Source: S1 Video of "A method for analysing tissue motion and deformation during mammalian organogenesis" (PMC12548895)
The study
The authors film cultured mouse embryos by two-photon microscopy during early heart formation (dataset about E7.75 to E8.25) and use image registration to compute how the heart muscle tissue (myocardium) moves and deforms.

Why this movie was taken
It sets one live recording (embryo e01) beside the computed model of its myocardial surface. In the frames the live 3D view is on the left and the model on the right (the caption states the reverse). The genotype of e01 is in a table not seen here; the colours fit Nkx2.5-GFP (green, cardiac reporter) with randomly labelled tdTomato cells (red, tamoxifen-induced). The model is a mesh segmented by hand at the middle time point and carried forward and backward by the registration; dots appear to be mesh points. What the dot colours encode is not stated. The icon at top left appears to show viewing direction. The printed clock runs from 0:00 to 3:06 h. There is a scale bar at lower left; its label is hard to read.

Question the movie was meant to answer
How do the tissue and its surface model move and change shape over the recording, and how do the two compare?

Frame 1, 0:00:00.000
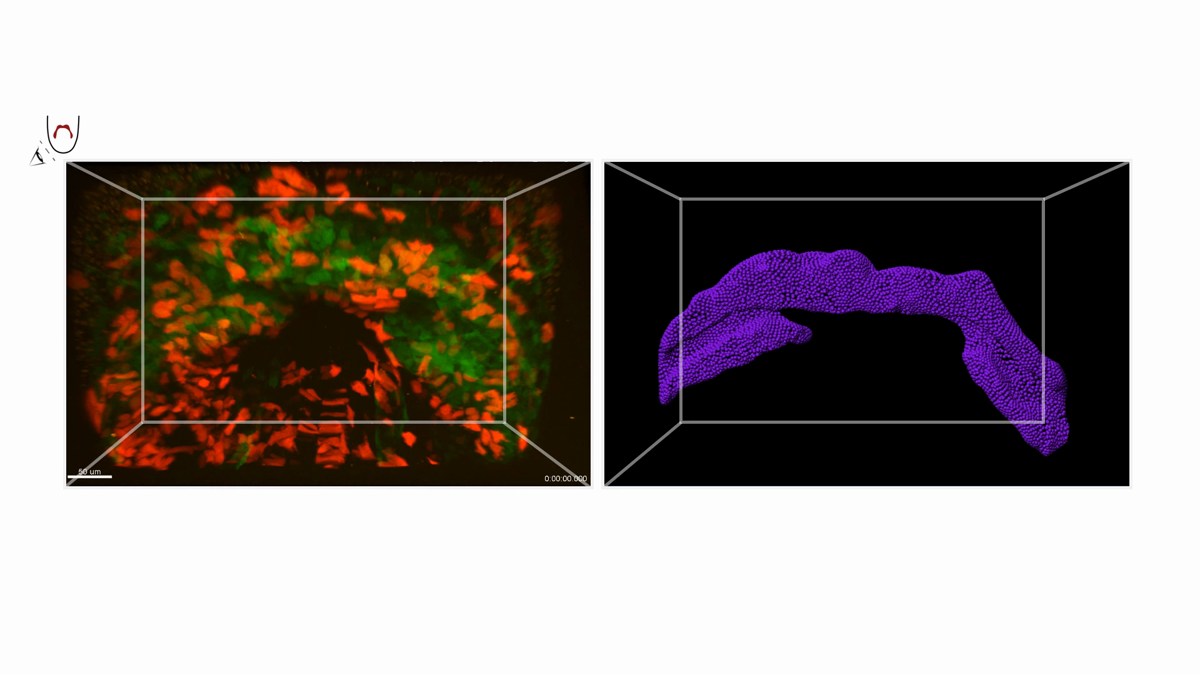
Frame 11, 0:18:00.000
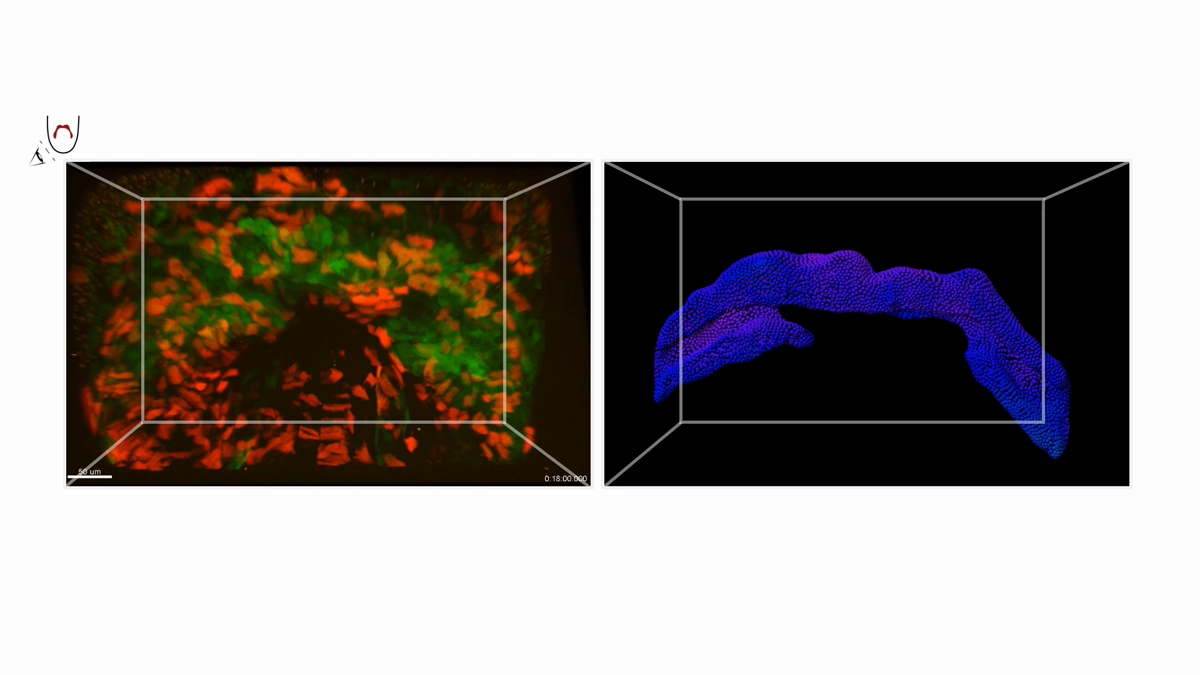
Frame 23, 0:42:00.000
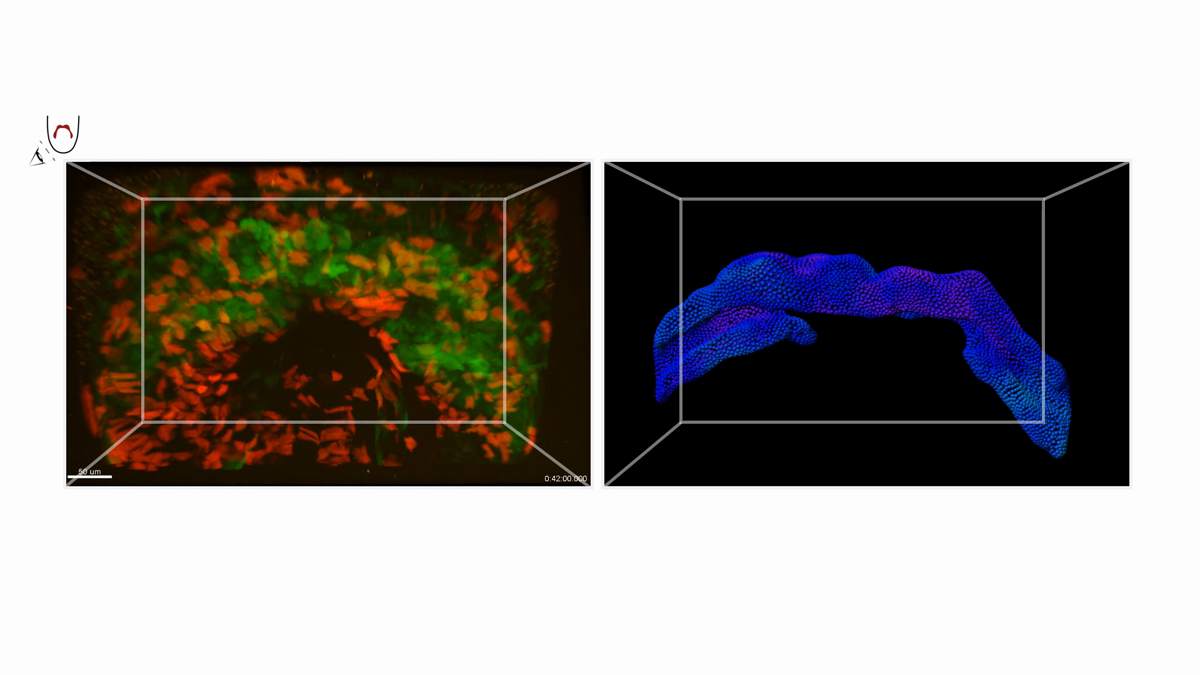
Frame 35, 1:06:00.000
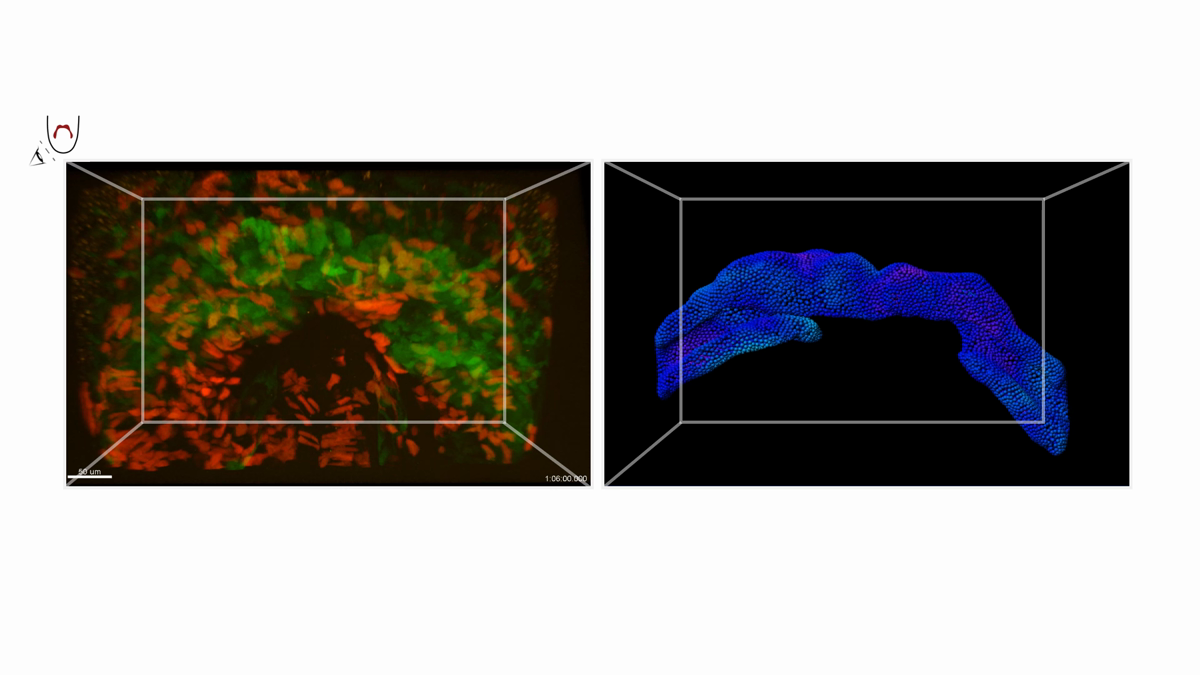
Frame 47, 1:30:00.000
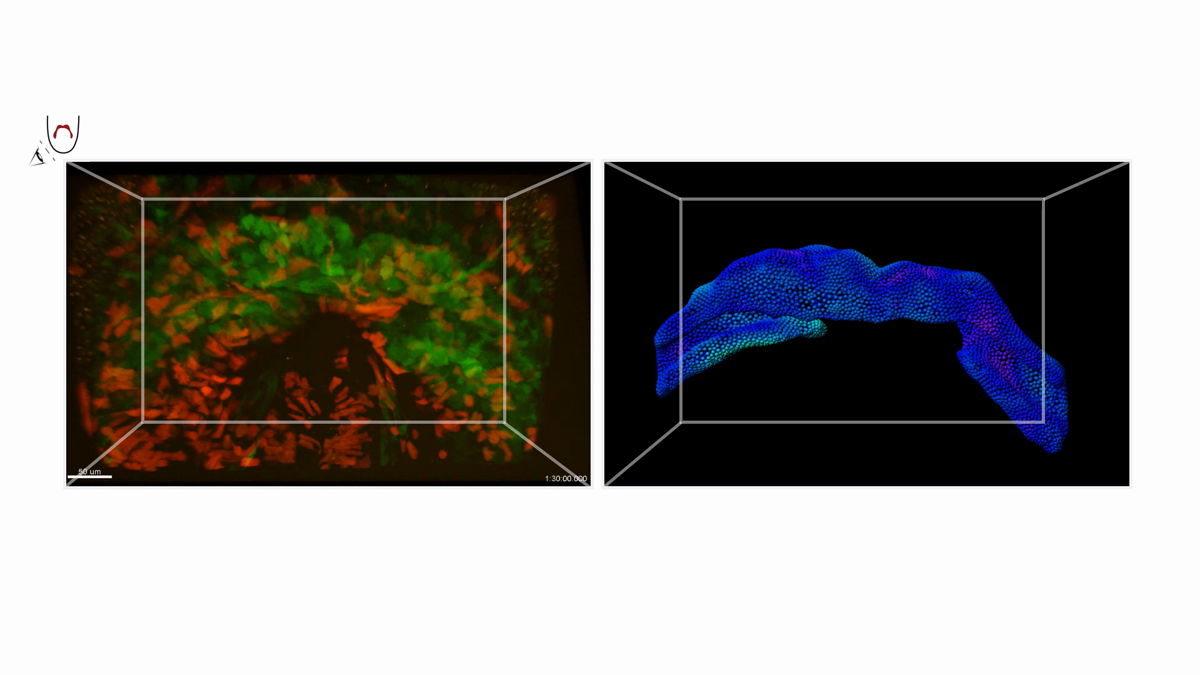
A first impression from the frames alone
The arch deepens around a nearly stationary front face, matched by a stationary bright cell in the embryo. Seen: the model's crown rises and its lower rim sinks with little change in span, while mesh points spread and the mapped value on the front face stays low. In the embryo a very bright Nkx2.5-GFP cell or cluster near the groove, and a doubly labelled neighbour, appear to hold nearly the same place throughout while the crown rises around them. Inference: this is directional surface expansion or outward bending about a central stagnation zone. The stationary cells offer an independent check on the registration that the earlier notes did not use.

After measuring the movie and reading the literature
Heart arch deepens past a few still cells
In one mouse embryo the early heart arch deepens over three hours while a bright cell near its middle ends almost where it began, but most tracked patches around it do move, and the same group has already published the stretching that explains this.

What could not be tested comes first. The claim needs strain and cell-to-mesh matching in three dimensions; this movie gives one projected view. The two-dimensional substitute did not settle it: at the same pixel the bright cell lies outside the mesh outline, and model and cell agree only after a vertical shift of 10-20 px that was itself chosen by fit.

What is seen: the model arch deepens at constant span, crown up 27-29 px and rim down about 22 px, mostly after 70 min. In the embryo one bright GFP object can be followed throughout and ends 4-6 px from its start; rim cells followed the same way move about 27 px. The broader wording fails. Among separate live patches in the central strip, 3 of 4 above the cell go up, 10 of 10 below go down, and at its level only 2 of 8 are nearly still; over the heart band 4 of 40 are. Left of centre there is no such split. The flanks go inward in 40 of 59. So a few still cells lie where motion changes direction; the face as a whole is not stationary. The low colour on the face adds nothing, since colour follows displacement (0.90).

Why is inferred. Head-tail stretching with convergence fits best (about 60%). Reliable patches give a vertical stretch near 1.4-1.5, lower bound 1.13-1.33, with horizontal 0.89-0.94. Against this, unfiltered dense flow in the embryo gives only 1.17 and 0.89, where the model gives 1.75 and 1.70, and mesh dots spread by only 13%. Tilt toward the viewer remains a serious rival (about 25%). Anchoring, force, growth and division are untested.

The source paper holds most of it: S3 Fig plots the height and width of this embryo; 83 of its cells were tracked to test the registration, with errors in S1 and S2 Figs and 12 of 13 cells rightly predicted by the fate map. Fig 4E and the text state that the middle stretches in a distinct direction. PMC13391082 reports midline craniocaudal strain, recruitment from the sides and mirror-image deformation about an equator. Movies S2 and S3 show deepening but cannot test still cells.

What is left as new is one cell in one embryo that ends where it began, in projection. It is ordinary until shown otherwise in 3D.

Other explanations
(1) Mainly tilt or rotation toward the viewer, with little strain: about 25%. For: dots not seen at first come over the crown, dot spacing hardly changes, dense live flow shows little stretch. Against: 3D height rise in e01, though height alone does not exclude rotation or bending; mesh anisotropy in other embryos. (2) Overlap of layers in the projection, e.g. the bright cell and its upward neighbours at a different depth from the mesh face: about 8%; fits the 15-25 px offset. (3) Physically anchored midline: about 5%, untested. (4) Model stasis from failed registration: about 2%; authors' 3D error for nine embryos including e01 is mostly well below 20 um. (5) Bright object is different cells: under 2%.

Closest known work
PMC13391082 (opened in part; same group and dataset): high anisotropy/low growth along the ventral midline, craniocaudal strain, lateral tissue recruited to the midline, and a mid-central ventricular region deforming in mirror image about an equatorial axis. Same: directional midline stretch and a mid-level symmetry. Differs: averaged strain maps; no low-displacement cells named. Left as new: only that one bright cell in e01 ends within about 6 px in projection. PMC5731822 (opened by keyword): antero-medial splanchnic mesoderm movement folds the crescent; same inward rim motion, no still front face. PMC11357989 (not opened; abstract opening): Atlas of the same shape change.

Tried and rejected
Sparse stretch estimates, in full (bootstrap percentiles 2.5 / 50 / 97.5): y 221-311, N=20, Fxx 0.83 / 0.94 / 1.01 and Fyy 1.33 / 1.47 / 1.60; y 245-311, N=16, Fxx 0.76 / 0.89 / 0.98 and Fyy 1.13 / 1.41 / 1.70. These are the values to use wherever stretch is quoted. They disagree with dense live flow (Fyy 1.17 and 0.89), which was scattered near the bright cell and not filtered for consistency. Other live/model mismatches: left inner rim Fyy 1.01 live against 0.52 model; first 226-patch comparison vertical r 0.45, median mismatch 13.2 px against median motion 17.6 px. Pixel-for-pixel mesh check: bright cell at offsets 0/10/15/20/25 px gives model dy -27/-9/+1/+3/+12; best whole-field offset 15-25 px, mismatch 8.6-9.4 px, vertical r 0.61-0.77. The offset was chosen by fit, so agreement after it is not independent. GFP crown edge threshold failed, so no live crown edge is claimed. The earlier phrase '485 tracks' counted overlapping patches; 199 are separate.

